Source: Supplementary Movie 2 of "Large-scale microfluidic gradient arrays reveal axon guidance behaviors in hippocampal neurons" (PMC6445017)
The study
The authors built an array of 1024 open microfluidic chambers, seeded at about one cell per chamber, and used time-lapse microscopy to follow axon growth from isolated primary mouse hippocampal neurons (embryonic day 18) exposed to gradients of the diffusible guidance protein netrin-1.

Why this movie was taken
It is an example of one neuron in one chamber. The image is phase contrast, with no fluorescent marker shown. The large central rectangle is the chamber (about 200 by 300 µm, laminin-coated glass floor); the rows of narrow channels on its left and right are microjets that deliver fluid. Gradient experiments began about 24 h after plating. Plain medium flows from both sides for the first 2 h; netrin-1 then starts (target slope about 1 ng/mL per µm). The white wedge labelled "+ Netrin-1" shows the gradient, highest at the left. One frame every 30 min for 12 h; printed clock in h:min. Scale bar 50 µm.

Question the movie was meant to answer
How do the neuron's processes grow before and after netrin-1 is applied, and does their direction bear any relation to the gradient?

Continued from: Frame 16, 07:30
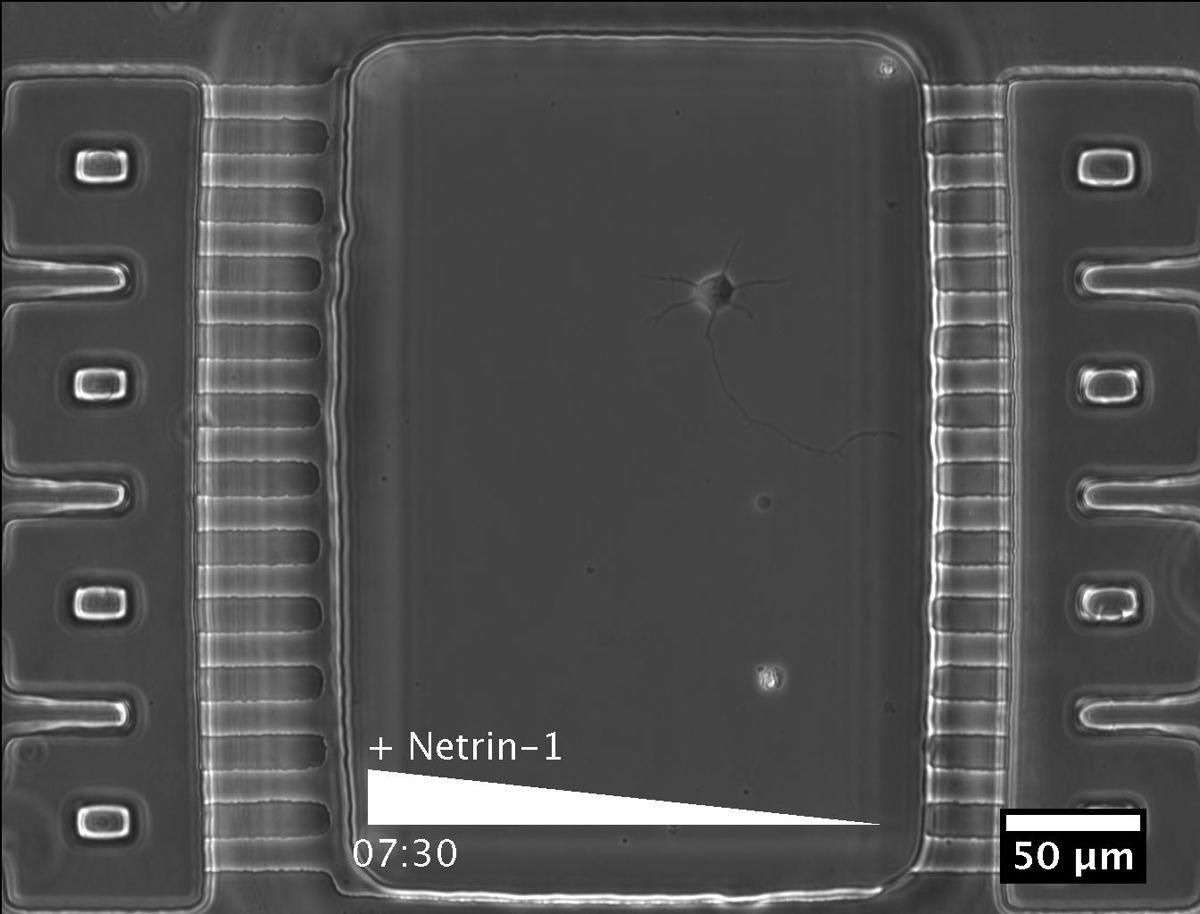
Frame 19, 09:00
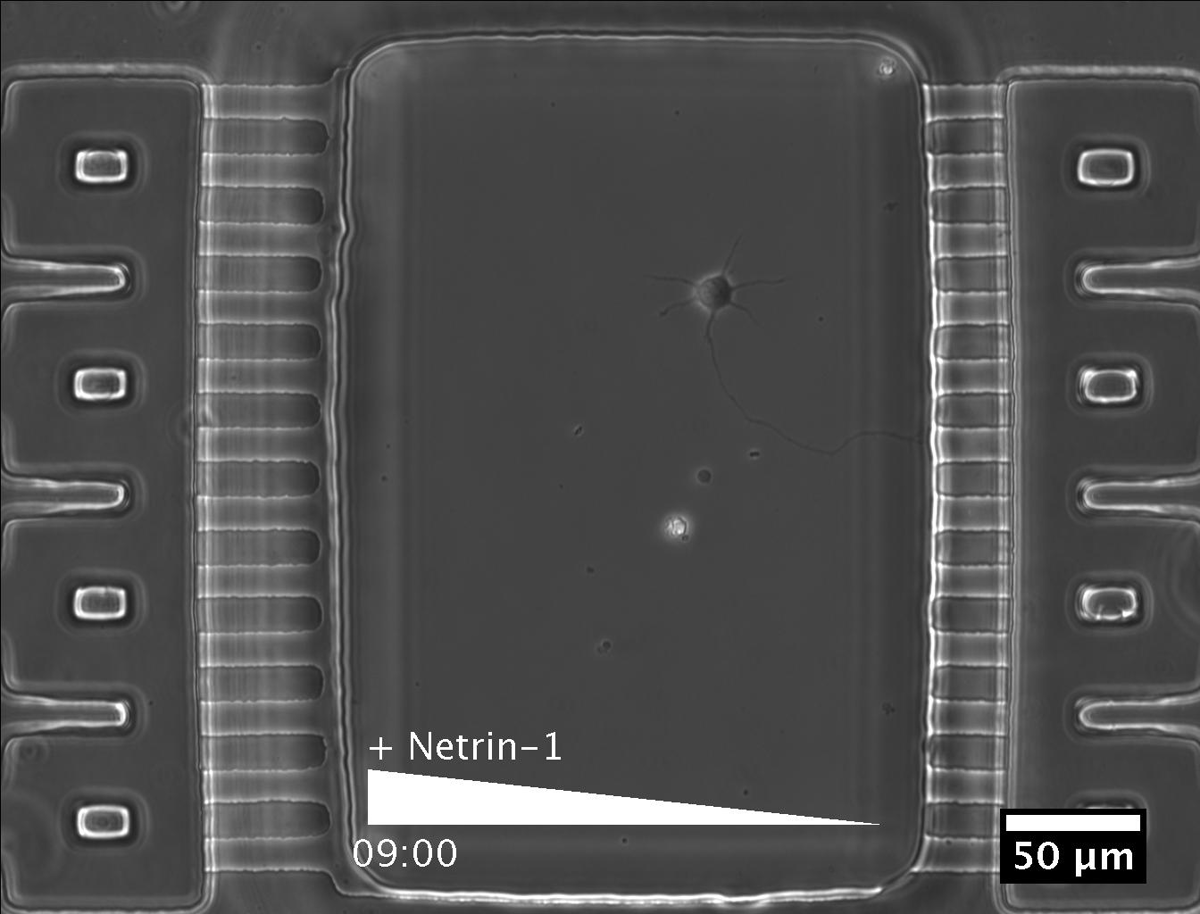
The axon reaches the low-netrin wall and then makes no further visible progress. Its growth cone speeds up again, adding roughly 7 µm by 08:00 and bringing the visible axon to about 113 µm. The slowing at 07:30 was therefore probably a brief pause, and reduced growth near the wall now looks a weaker explanation.

At the wall the tip stays active. By 08:30 its end is splayed along the edge and a side branch of about 6–7 µm leaves the axon a few micrometres behind it; by 09:00 the branch is gone. The growth cone is probably searching sideways for a way on and withdrawing the branch that gained no hold.

The wall probably blocks further advance, though the bright phase edge could hide a tip climbing it or entering a microjet. No retraction or turn back toward netrin-1 is visible. With almost no gradient left ahead, this stop says little about guidance: repulsion and persistent growth would both end here.

The shaft keeps its bends while loose bodies drift tens of micrometres nearby, so the axon seems well anchored to the laminin. The left-pointing neurite does not regain the length it lost, staying at about 15–17 µm, and the others change by only a few micrometres, leaving the cell clearly polarised in shape.

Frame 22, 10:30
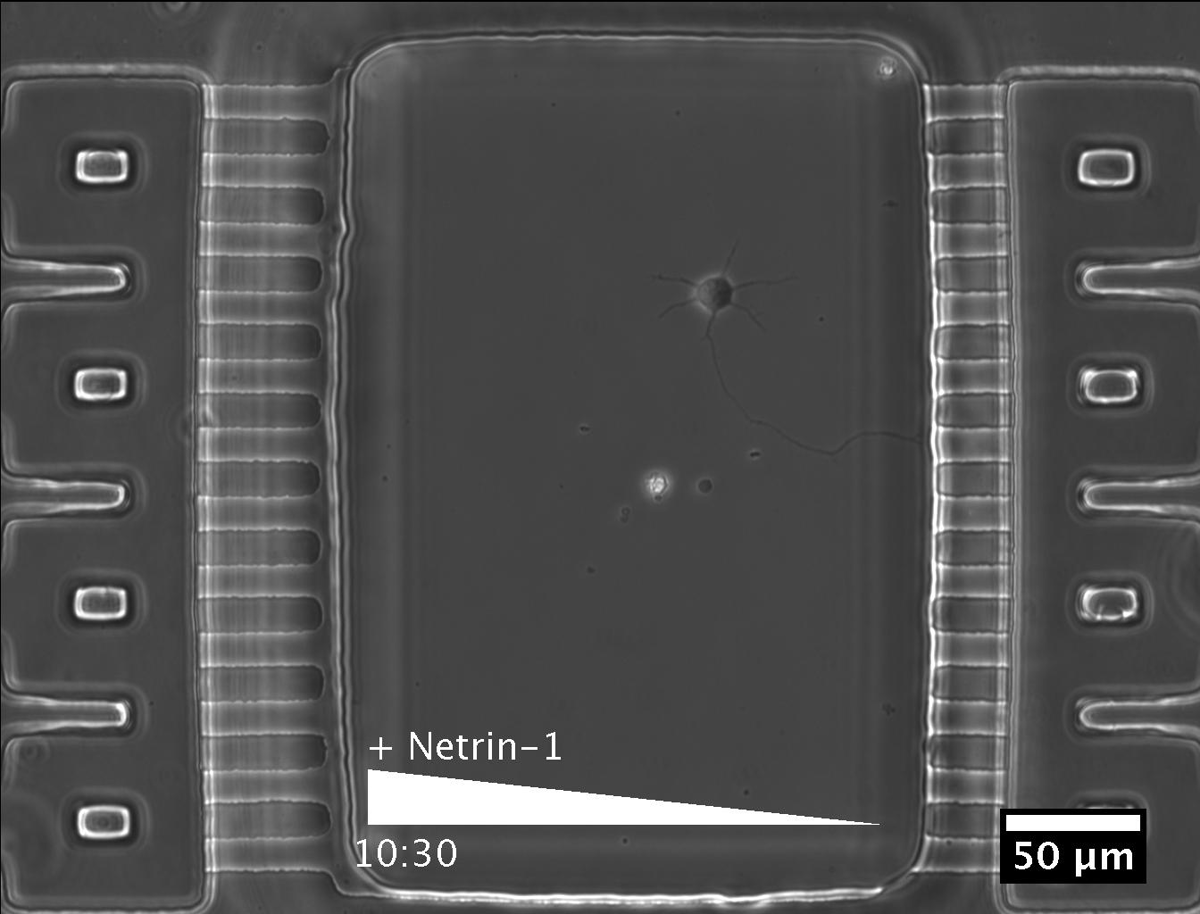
The neuron holds its axon at the low-netrin wall without net growth or retraction. The visible length stays near 113 µm, and the end has now been at the wall for about 2.5 h, far longer than its half-hour pauses in the open. That favours a physical barrier over an ordinary pause, although a tip hidden at the wall or inside a microjet remains possible. The last stretch thins and fades at 10:00 and is clear again by 10:30, so the outer axon is not static, although contrast is poor beside the wall.

The shaft neither bows nor straightens between its bends. Adhesion to laminin is therefore probably holding it, with no visible sign of axon being pushed forward or pulled taut. Even after hours in netrin-1, only tiny, short-lived spurs appear along it and none grows into a branch toward the source.

The minor neurites remain dynamic. The lower-right and right-hand ones each gain perhaps 4 µm, and the upper one extends with a forked tip at 10:00, then withdraws by 10:30. The left-pointing one fluctuates with no net gain. The modest gains are on the low-netrin side, but ordinary turnover, or material freed by the stalled axon, could explain them equally well.

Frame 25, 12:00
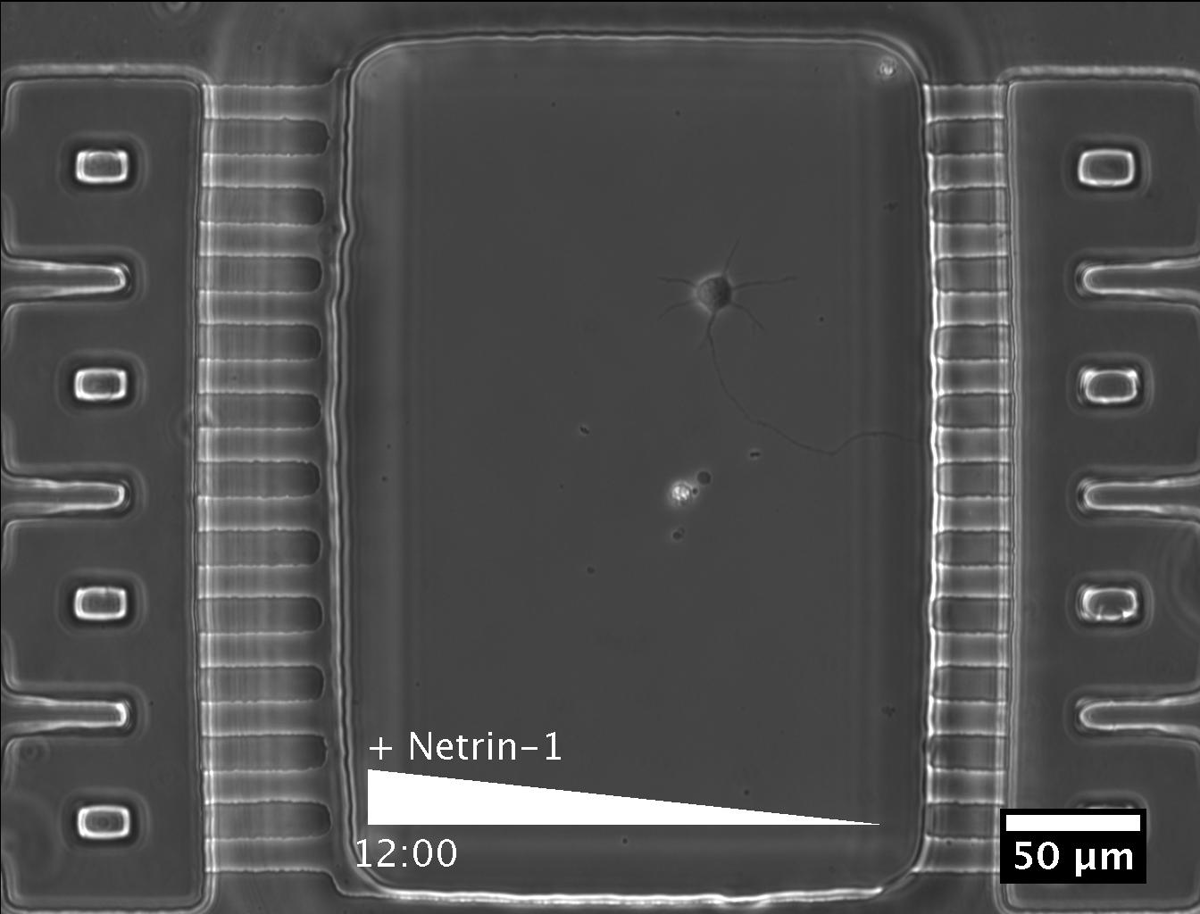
The neuron ends the movie polarised in shape, its axon still held at the low-netrin wall after about 4 h there. The shaft and both bends keep their course, so laminin adhesion still probably anchors it. At 11:30 a spur of about 6–7 µm grows from the second bend and is gone by 12:00: the shaft can still start a branch but does not keep it. By 12:00 the last few micrometres look fainter; the same stretch faded and recovered around 10:00, so this is not clearly the start of retraction.

The minor neurites keep cycling without lasting gain. The right-hand one shortens by 5–6 µm at 11:00 and recovers by 11:30; the left-pointing one shortens by about 5 µm at 12:00, to roughly 14 µm, less than half its starting length. Much of its overall loss came before netrin-1. Nothing suggests a second axon emerging.

Overall, the axon averaged roughly 12 µm/h in plain medium and 11 µm/h from netrin-1 onset to the wall, so the ligand did not visibly change its pace. Its path down the gradient argues against attraction of this axon and allows repulsion, but its outer part already pointed 45° that way in plain medium, and spontaneous turning remains possible. Deciding between them needs many neurons and gradient-free controls.

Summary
An isolated hippocampal neuron turned one of several similar neurites into a long, axon-like process. Known machinery includes actin-rich growth cones pulling on laminin while microtubules consolidate the path behind; netrin-1 can bias this through DCC and UNC5 receptors, and laminin can switch attraction to repulsion in frog retinal growth cones (PMC6080411). None of these receptors or cytoskeletal proteins is visible here.

At 00:00 the longest of about six neurites faced the future netrin-1 source. By 01:30 a lower neurite had overtaken it in plain medium, growing from about 20 to 53 µm and pulling back to 42 µm, its outer part already angled about 45° away from the source. It nearly paused until netrin-1 began at 02:00, then reached 62 µm by 03:30, bending further down the gradient. By 05:30 it swung about 45° across the gradient axis without losing its overall down-gradient course, kept one prong of a fork, stalled by 06:30, then resumed. It reached the low-netrin wall at about 08:00, near 113 µm, and stayed until 12:00, making only short-lived side spurs. Minor neurites stayed short and kept fluctuating. The axon identity rests on shape alone.

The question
Partly answered. The leading neurite averaged about 12 µm/h before netrin-1 and 11 µm/h from onset to the wall, so growth did not visibly speed up or slow down, although its stop-and-go pattern makes this comparison rough. Direction did relate to the gradient: the axon progressed toward low netrin-1 from onset to the wall. This argues against attraction of this axon and allows repulsion; the authors' caption presents it as turning away. One cell does not prove repulsion, because it was already heading that way in plain medium, the turn after onset added only about 30°, the 05:30 turn merely crossed the gradient axis, and the wall ended the test at about 08:00. In the paper's two other movies, under the same kind of gradient, neurites grow toward the source, so responses differ between cells; neither is a gradient-free control.

Minor neurites showed no consistent directional response. The source-facing one ended at less than half its starting length, but much of that loss came before netrin-1, and a further drop at 07:30 coincided with an apparent disturbance of the chamber.

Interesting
First, the axon candidate emerged from a short neurite while the initially longest one shrank, before netrin-1. This could mean that intrinsic competition, more than starting length, selects the axon. The overtaking is clear; the mechanism is a guess. A kinesin-1 motor-domain reporter, which moves among neurites before axon specification (PMC4893161), imaged in many neurons and followed by Tau-1 or ankyrin-G staining, would test it.

Second, the first turn followed a fork of the tip with one prong surviving; at the second, a new heading and a fork appeared together, the bend lying behind the old tip. Steering may work by selective microtubule capture. I am fairly confident that a prong was lost each time, less so of the cause. Imaging EB3 and actin every few seconds, with low-dose nocodazole or taxol, would test it.

Third, the axon stayed at the wall for about 4 h without visibly turning back or buckling, and the side spurs it made there and at its bend vanished within about half an hour. Contact may halt growth, or the tip may have hidden in a microjet. The stop is clear, its cause uncertain. A membrane dye with confocal imaging would find the tip; reversing the gradient would show whether it still responds.

